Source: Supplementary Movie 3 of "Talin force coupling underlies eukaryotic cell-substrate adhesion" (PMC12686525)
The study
The authors compare talin, an adaptor protein linking adhesion receptors to actin, between mammals and the amoeba Dictyostelium discoideum. They express mammalian, amoeboid or chimeric talins in mouse fibroblasts lacking talin-1 and talin-2 (Tln1/2-/-), and also study talin in living amoebae.

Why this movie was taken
It belongs to a set of live recordings of focal adhesions (the sites where cells attach to the substrate) in cells with different talins. Here a Tln1/2-/- fibroblast expresses chTalB, a fusion of the human talin-1 head with the rod of Dictyostelium talin-B; companion movies show full-length talin-1 and chTalA. Green is the fluorescently tagged talin (probably the YPet of a YPet-mCherry sensor module between head and rod; the channel is not stated for this movie). According to the methods, live fibroblasts are imaged by confocal microscopy at 37 °C on fibronectin-coated glass. Single panel; printed clock, apparently h:min:s, reading 02:12:00 in the last frame. Frame interval not stated. Scale bar 10 µm.

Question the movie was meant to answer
How do the talin-labelled focal adhesions of a chTalB cell behave over time?

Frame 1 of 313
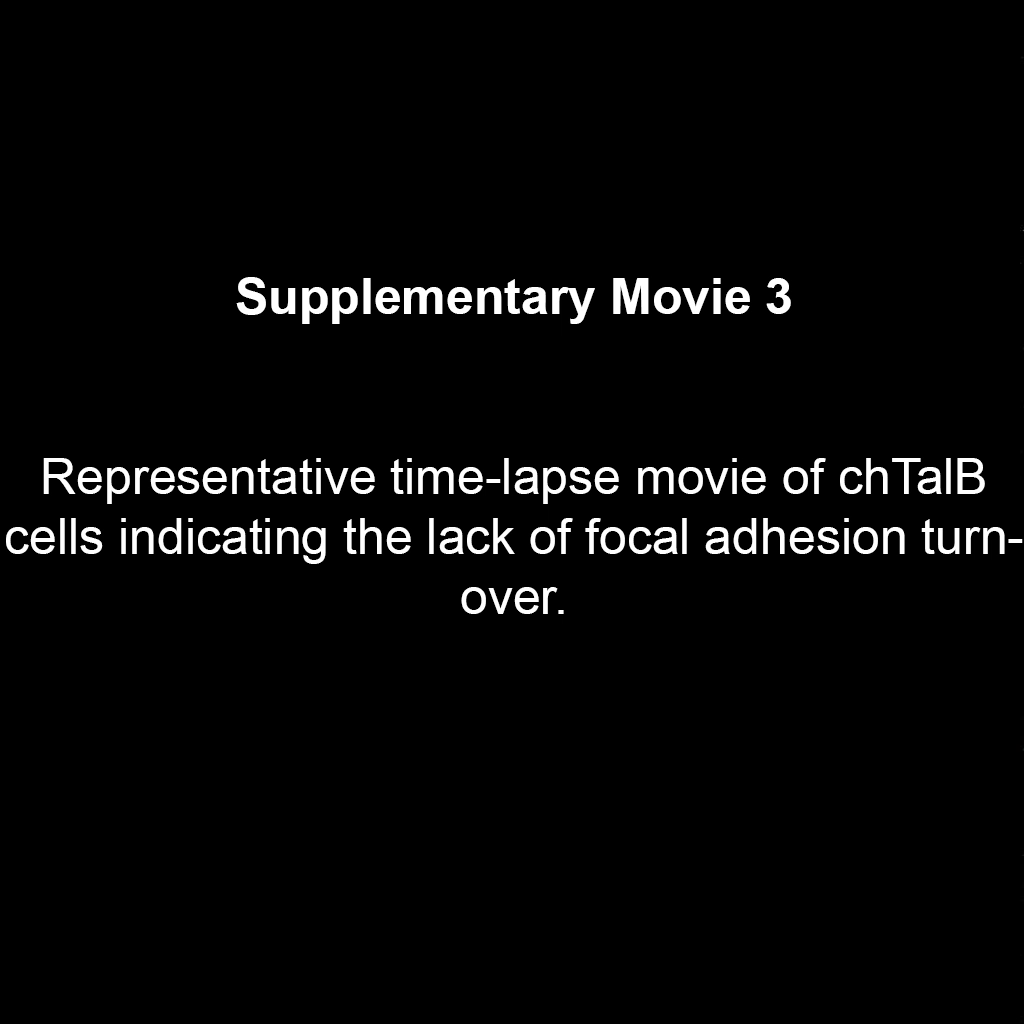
The system is a mouse fibroblast's attachment to fibronectin, rebuilt around a hybrid talin. In ordinary fibroblasts, talin's head binds and activates integrin tails at the membrane, while its rod of helical bundles binds actin. Actomyosin pull can unfold rod bundles, exposing vinculin sites that reinforce the link. Focal adhesions normally turn over: new ones form beneath the advancing edge, some mature under tension, and others disassemble within minutes to tens of minutes, letting the cell move.

This cell lacks its own talin-1 and talin-2, so its integrin–actin connection should depend on chTalB. The human head should still engage mouse integrin, but the Dictyostelium talin-B rod, which evolved in an amoeba without canonical integrins, supplies the actin linkage and mechanical response. The experiment therefore asks whether a foreign rod alters how adhesions grow, slide and dissolve. The tagged talin reports where chTalB accumulates, not integrin or actin directly.

No cell is visible yet; this frame is a title card, so the starting state of the adhesions is unknown. Its text states the authors' reading, a lack of focal adhesion turnover. To support that, individual chTalB plaques should persist in place, with few appearing or disappearing; persistent plaques could still exchange talin molecules.

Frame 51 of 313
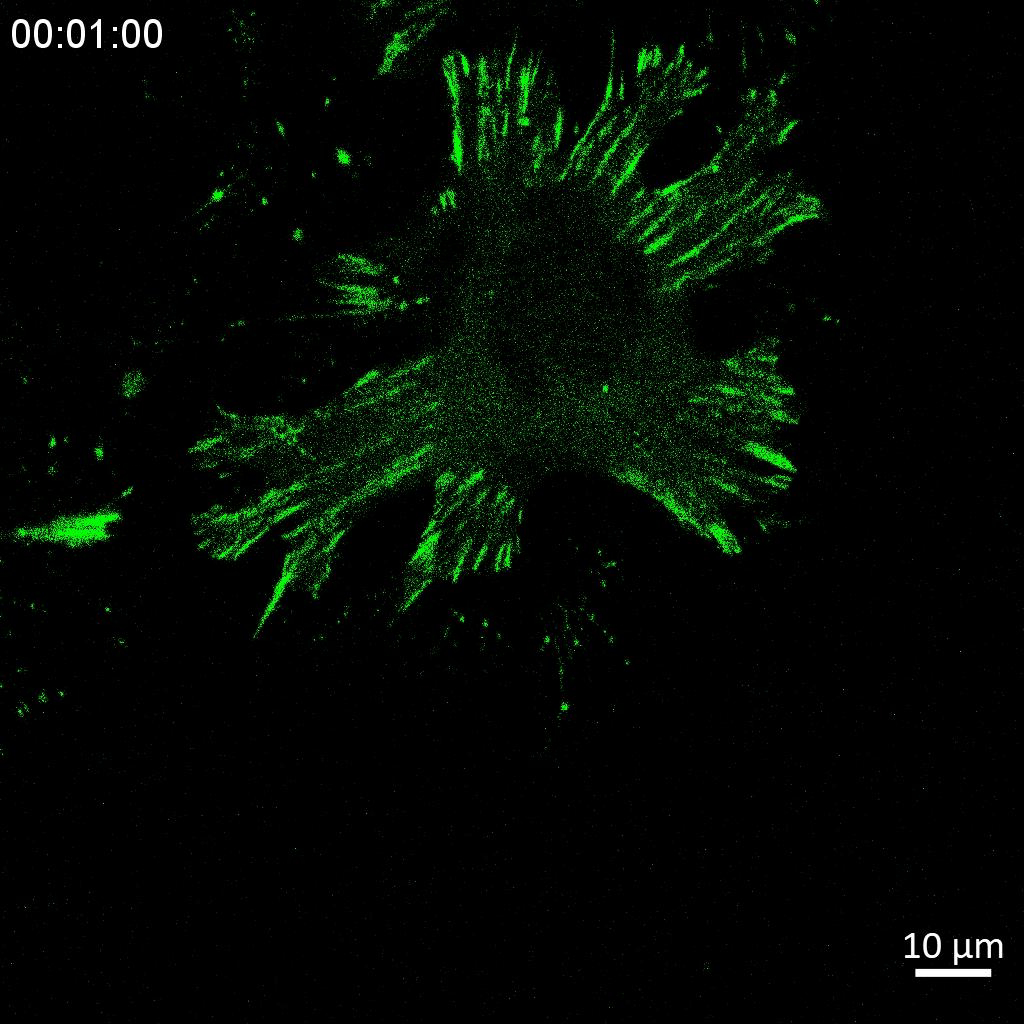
The chTalB cell is already well spread and firmly anchored, so the hybrid talin can build adhesions without the cell's own talins. chTalB concentrates in dozens of elongated plaques, many about 5–10 µm long, with only a weak diffuse pool in the cell body. The human head is probably docked on integrin while the talin-B rod connects to actin. The plaques point radially toward the cell centre, as expected if they align with actomyosin bundles pulling inward, though actin is not labelled.

Plaques fill several lobes around the cell, separated by inward-curving edges, which suggests contractile tension held between anchored sites. No single lobe looks like a dominant front. Many plaques reach far back from the lobe tips, fitting adhesions that outlast the edge that made them, but one time point cannot show persistence. chTalB streaks and spots beyond the cell may belong to neighbours, thin retraction fibres or adhesion remnants left on the fibronectin.

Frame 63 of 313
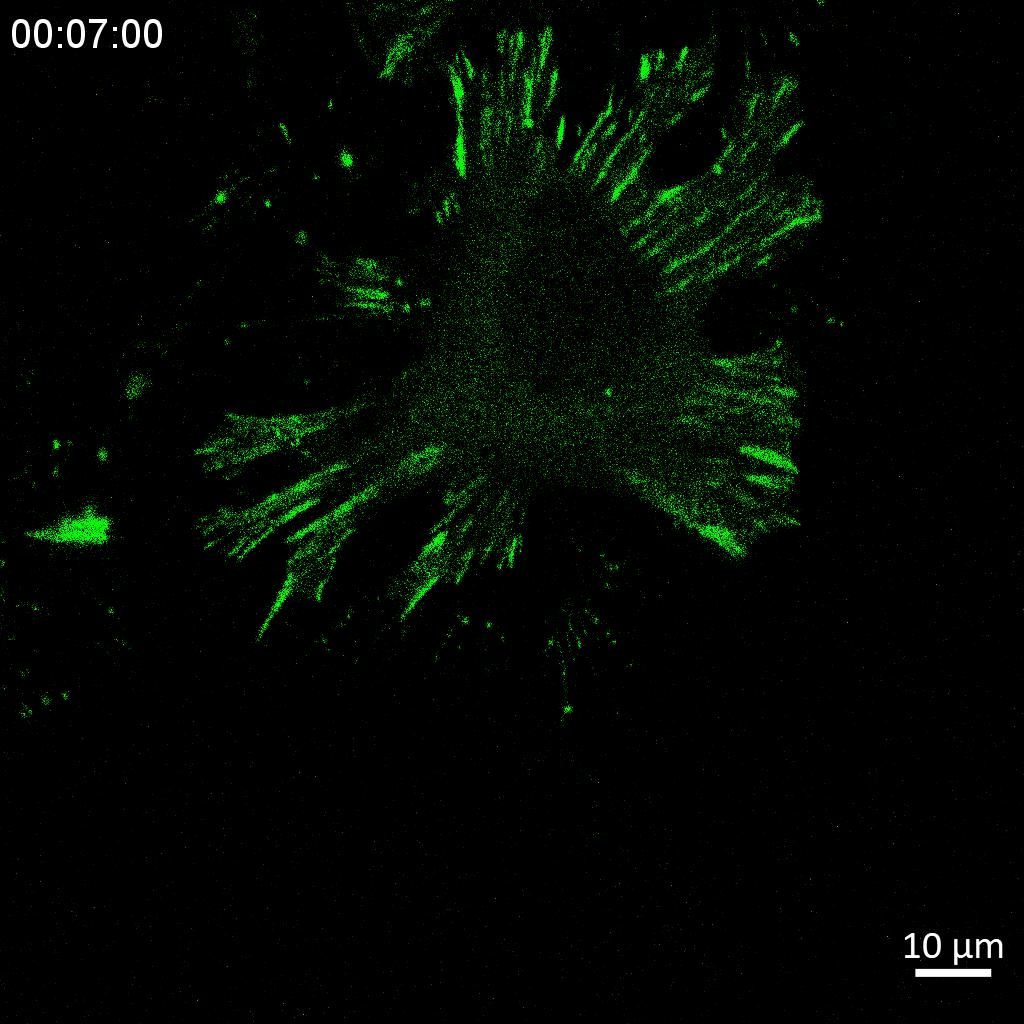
The chTalB cell keeps nearly all its large anchors while its membrane and weaker adhesions remodel around them. Most long plaques, especially those in the two right-hand lobes, hold their position and radial direction for six minutes. This suggests that the integrin–talin–actin links resist the inward pull without sliding, although typical focal adhesions can also last this long.

The cell is not frozen, however. The top lobe advances about 3 µm and gains chTalB streaks near its tip, so the hybrid talin can still be recruited to new or lengthening adhesions. In the lower lobe several short plaques fade, and the diffuse signal between the lower-left plaques thins, leaving them as separate fingers. Probably the cell edge there is drawing back between sites that stay anchored. Some talin loss from individual plaques is therefore visible, which argues against a complete block of turnover; slow disassembly of the large plaques fits better so far.

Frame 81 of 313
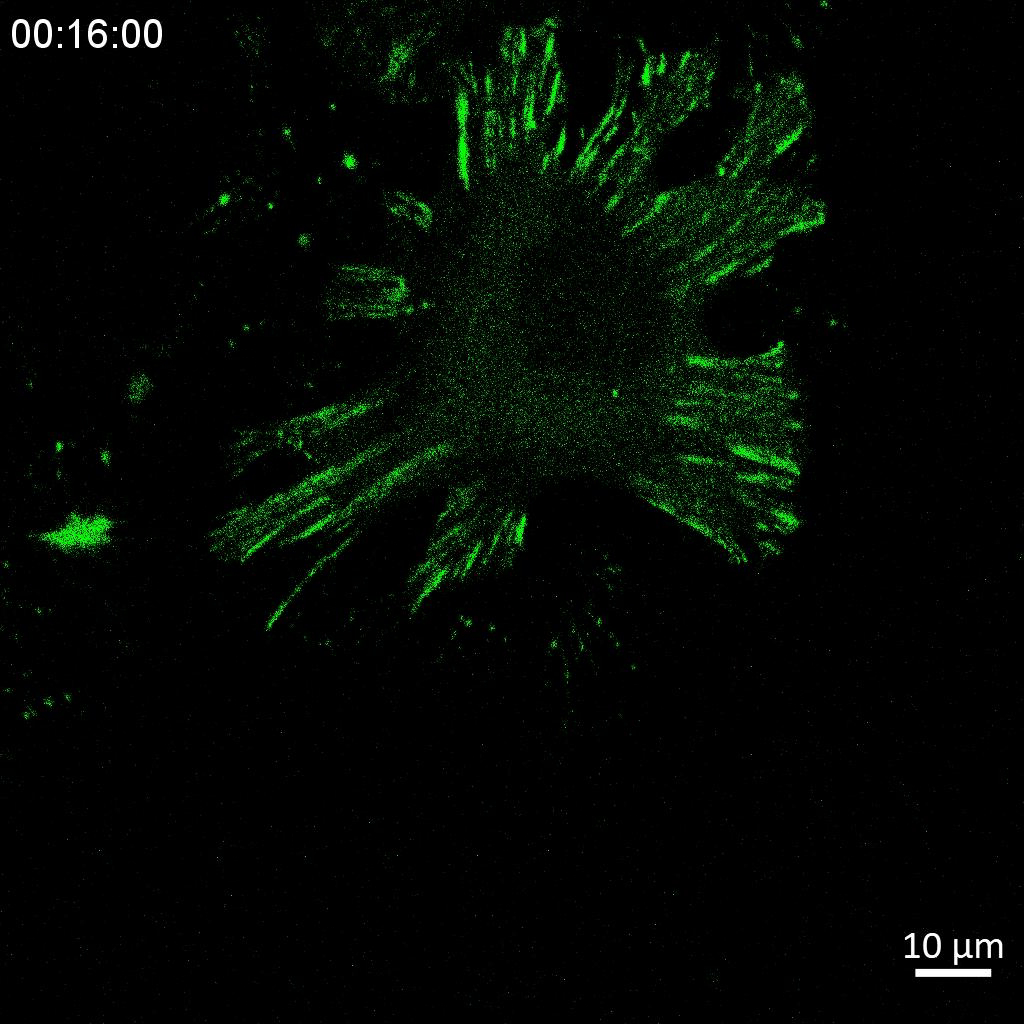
The chTalB cell is redistributing its anchors over these nine minutes: many large plaques persist while others form or are lost at the lobes. In the right-hand lobes most radial plaques stay recognisable. At the lower right corner, however, the broad terminal plaque thins to a line along the concave edge as new short plaques brighten beside it, suggesting local protrusion with fresh talin recruitment. The lower lobe also regains short plaques after its earlier loss.

At the lower left the cell is yielding ground. One finger tip withdraws by about 4–5 µm, and its neighbour narrows to a thin strand whose tip remains nearly fixed, as if contractility is drawing in membrane around a durable anchor.

The tall plaque bordering the top lobe persists but is being lost from its outer end, which retreats by about 2 µm while its inner end moves only about 1 µm inward. Talin therefore probably leaves the distal part of a strong anchor with a little slip or growth at its inner end, so not all of its talin is held in place. Turnover is uneven and not absent, though molecular exchange cannot be judged here.

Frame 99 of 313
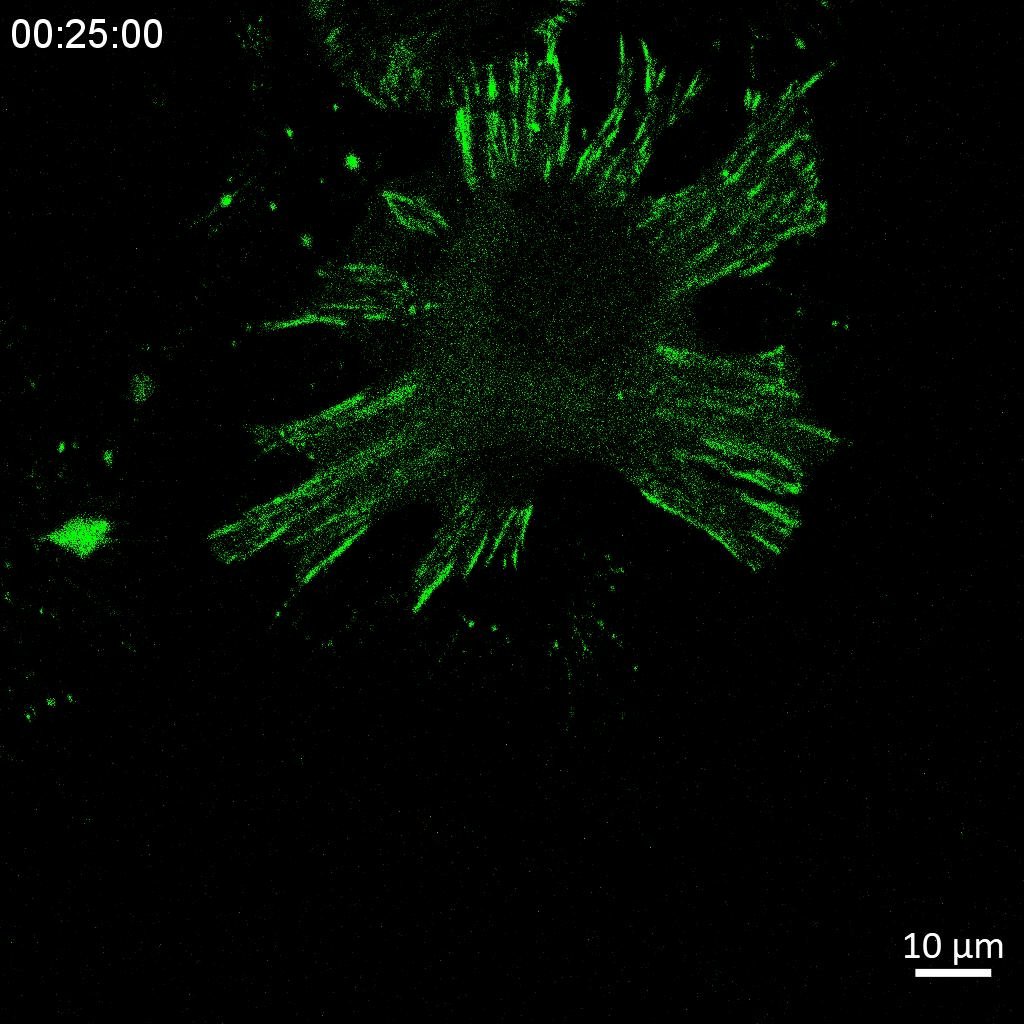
The chTalB cell is shifting its grip, adding anchors on some sides while letting go on others. On the left, it extends by roughly 8–10 µm as chTalB builds a long new streak ahead of the small plaque cluster, whose inner rim fades: assembly outward with loss behind, much as in ordinary turnover. At the upper right, plaques fill the gap between two lobes, and a new chTalB spike extends past the lower right lobe.

The top lobe recoils by about 4–5 µm, still tethered by a thin strand. The thin strand at the lower left, which I read as held by a durable anchor, loses talin from its outer part, leaving spots that are probably adhesion remnants. Its inner part thickens into a strong new streak with membrane filling in beside it, so by 25 min the foothold ends about 7 µm closer to the cell. The cell has replaced this anchor with an inner one and has not simply released it.

The uppermost plaque of the lower right lobe creeps inward by about 3–4 µm over the interval, either sliding under actomyosin pull or growing inward while losing its outer end. Many large plaques persist, but a complete lack of turnover does not fit this cell so far.

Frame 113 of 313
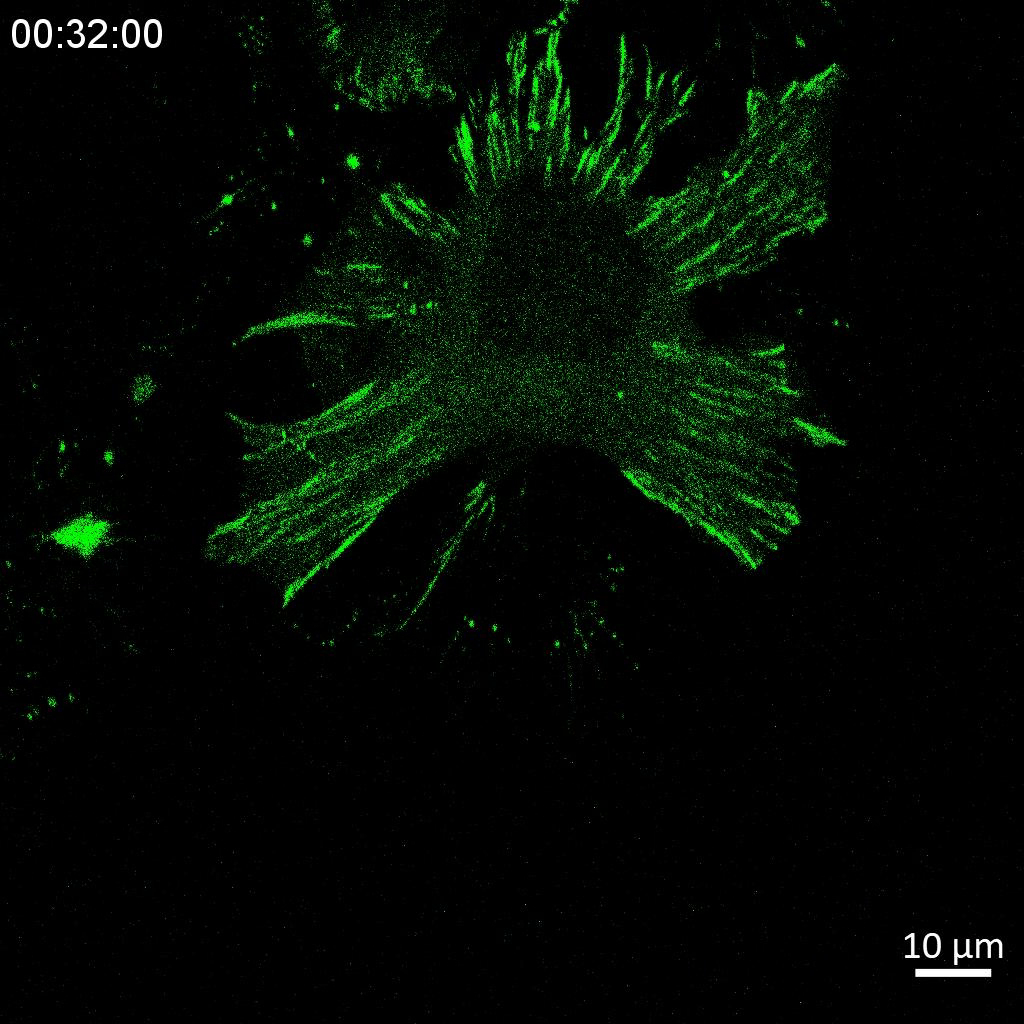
The chTalB cell loses a whole attachment site this time, and its neighbouring anchors appear to take up the load. Between about 27 and 31 min the lower lobe collapses. Its right-hand plaques fade first, then the membrane draws in by roughly 10–15 µm, leaving a thin strand with its far end still held and short chTalB streaks now closer to the cell body. Contractility probably outlasted these links, so some adhesions dissolved or slid while a few tethers resisted.

The cell now spans the gap with one broad concave edge, and chTalB strengthens along both flanks, most clearly on the lower right. This fits tension redistributing to the remaining anchors, although edge bundling could also concentrate talin there. Several bright plaques inside the lower right lobe dim meanwhile, as the spike beside them thickens.

On the left, the long streak thickens and the lower left lobe spreads with a new spike. Many top-lobe plaques still persist, so durability varies sharply between sites.

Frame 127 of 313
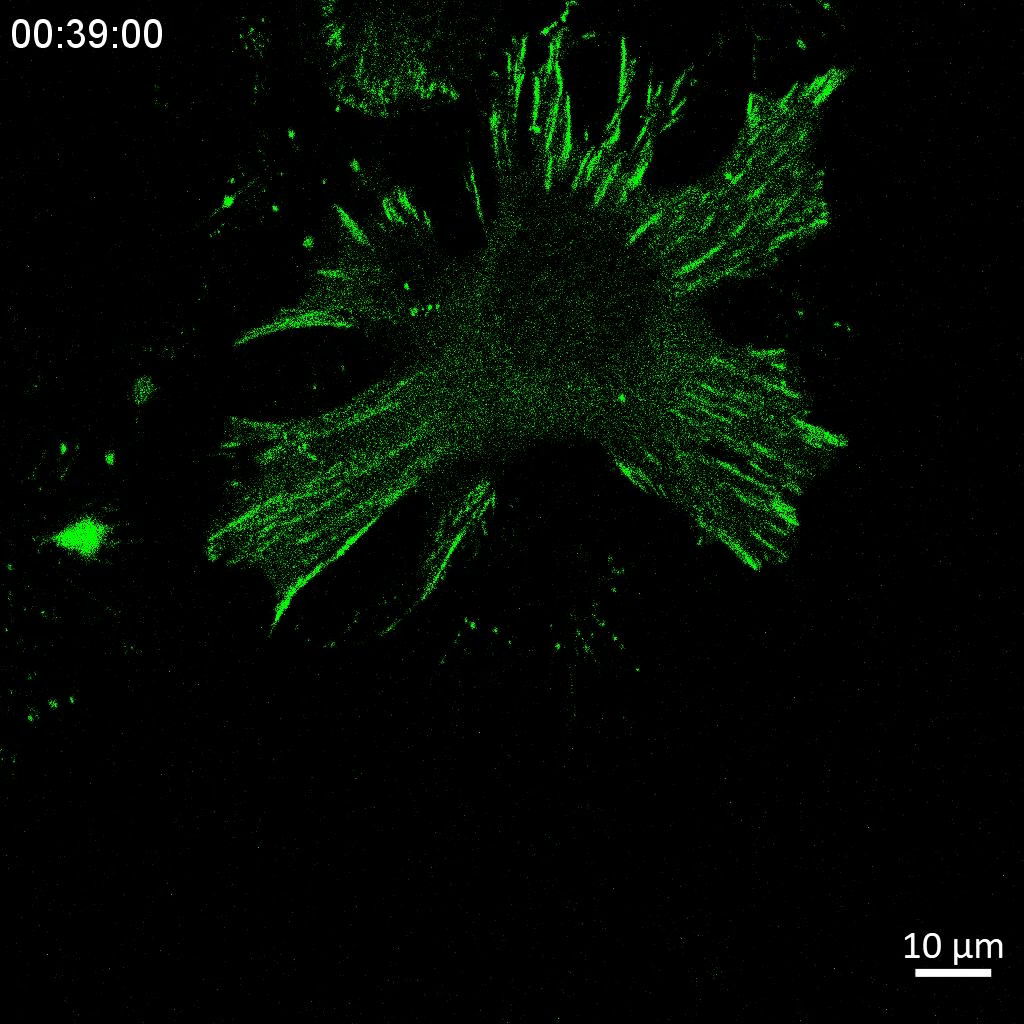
The chTalB cell releases two anchors that had seemed durable and rebuilds grip elsewhere. The tall plaque bordering the top lobe goes on losing its outer end while the membrane beside it recoils into a deep cleft, most clearly after about 36 min. Between about 37 and 39 min its remainder is pulled inward by roughly 5 µm and narrows to a thin streak. Because slow loss at the outer end comes before the sudden inward movement, talin loss probably weakens this anchor until contractility drags it in. The innermost plaque of the lower right lobe, probably the one that crept inward before, dissolves by about 35 min.

The cell also re-spreads from the collapsed lower lobe: chTalB streaks lengthen and thicken along the surviving tether as diffuse signal fills in around them, so old contacts may guide regrowth. The left lobe shortens its paired streaks while gaining a new outer plaque.

On the lower right concave edge, the continuous streak breaks in its middle, so the reinforcement I proposed was at best temporary. Many top-lobe and upper-right plaques still hold.

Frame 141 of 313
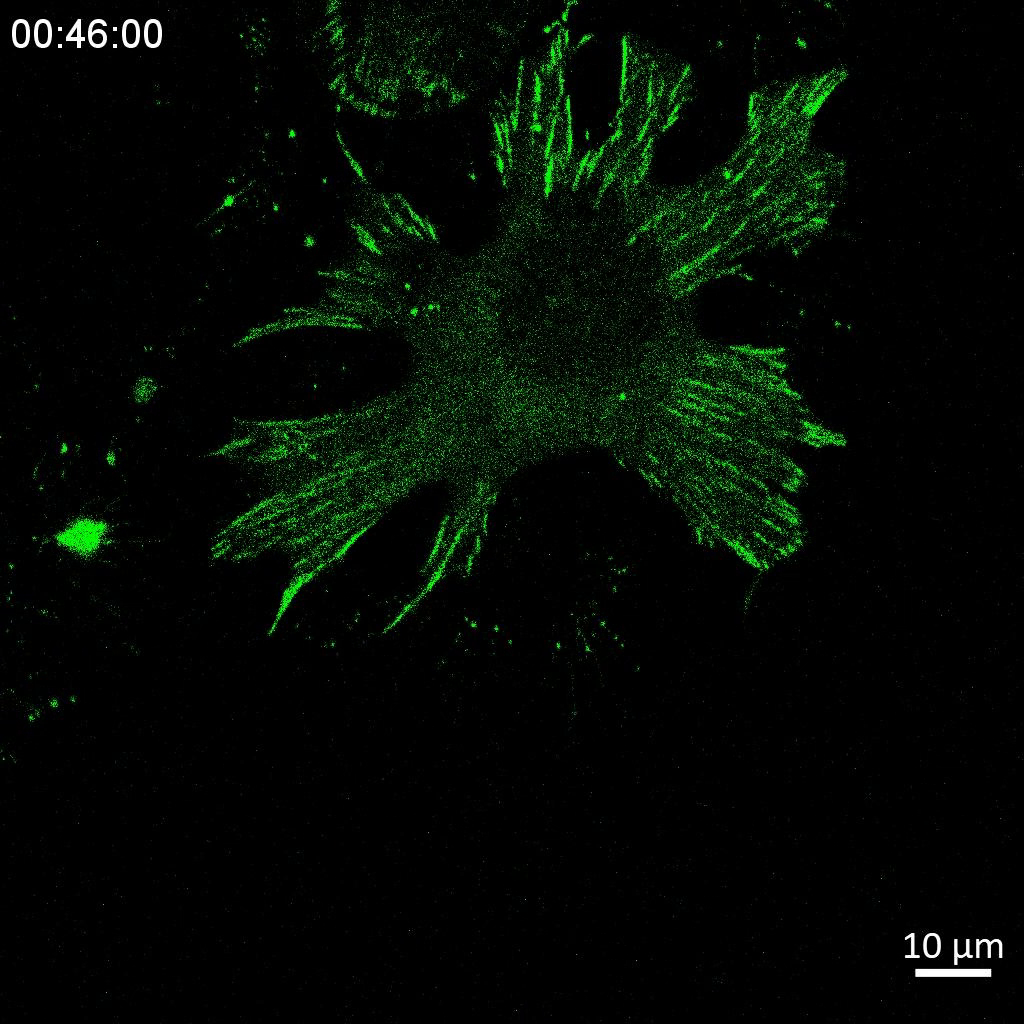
The chTalB cell keeps trading old inner anchors for newer outer ones. The thin remnant of the tall top-lobe plaque disappears by about 42 min apart from a spot, so its sliding and thinning ended in near-complete talin loss. The plaque on the lower right concave edge also fades by about 46 min, and several inner streaks thin in the lower left lobe and at the base of the top lobe.

Meanwhile, chTalB extends outward along the surviving lower tether by roughly 5 µm and fills short parallel streaks beside it, supporting regrowth along an old contact. The upper left plaque cluster sends a thin spike toward the neighbouring cell, and the upper right lobe broadens slightly.

Contractility probably deepens the cleft between the left and lower left lobes by about 5 µm, where the plaques on either side still hold. Many long plaques in the top and right lobes persist, so slow, site-dependent turnover remains the best reading.

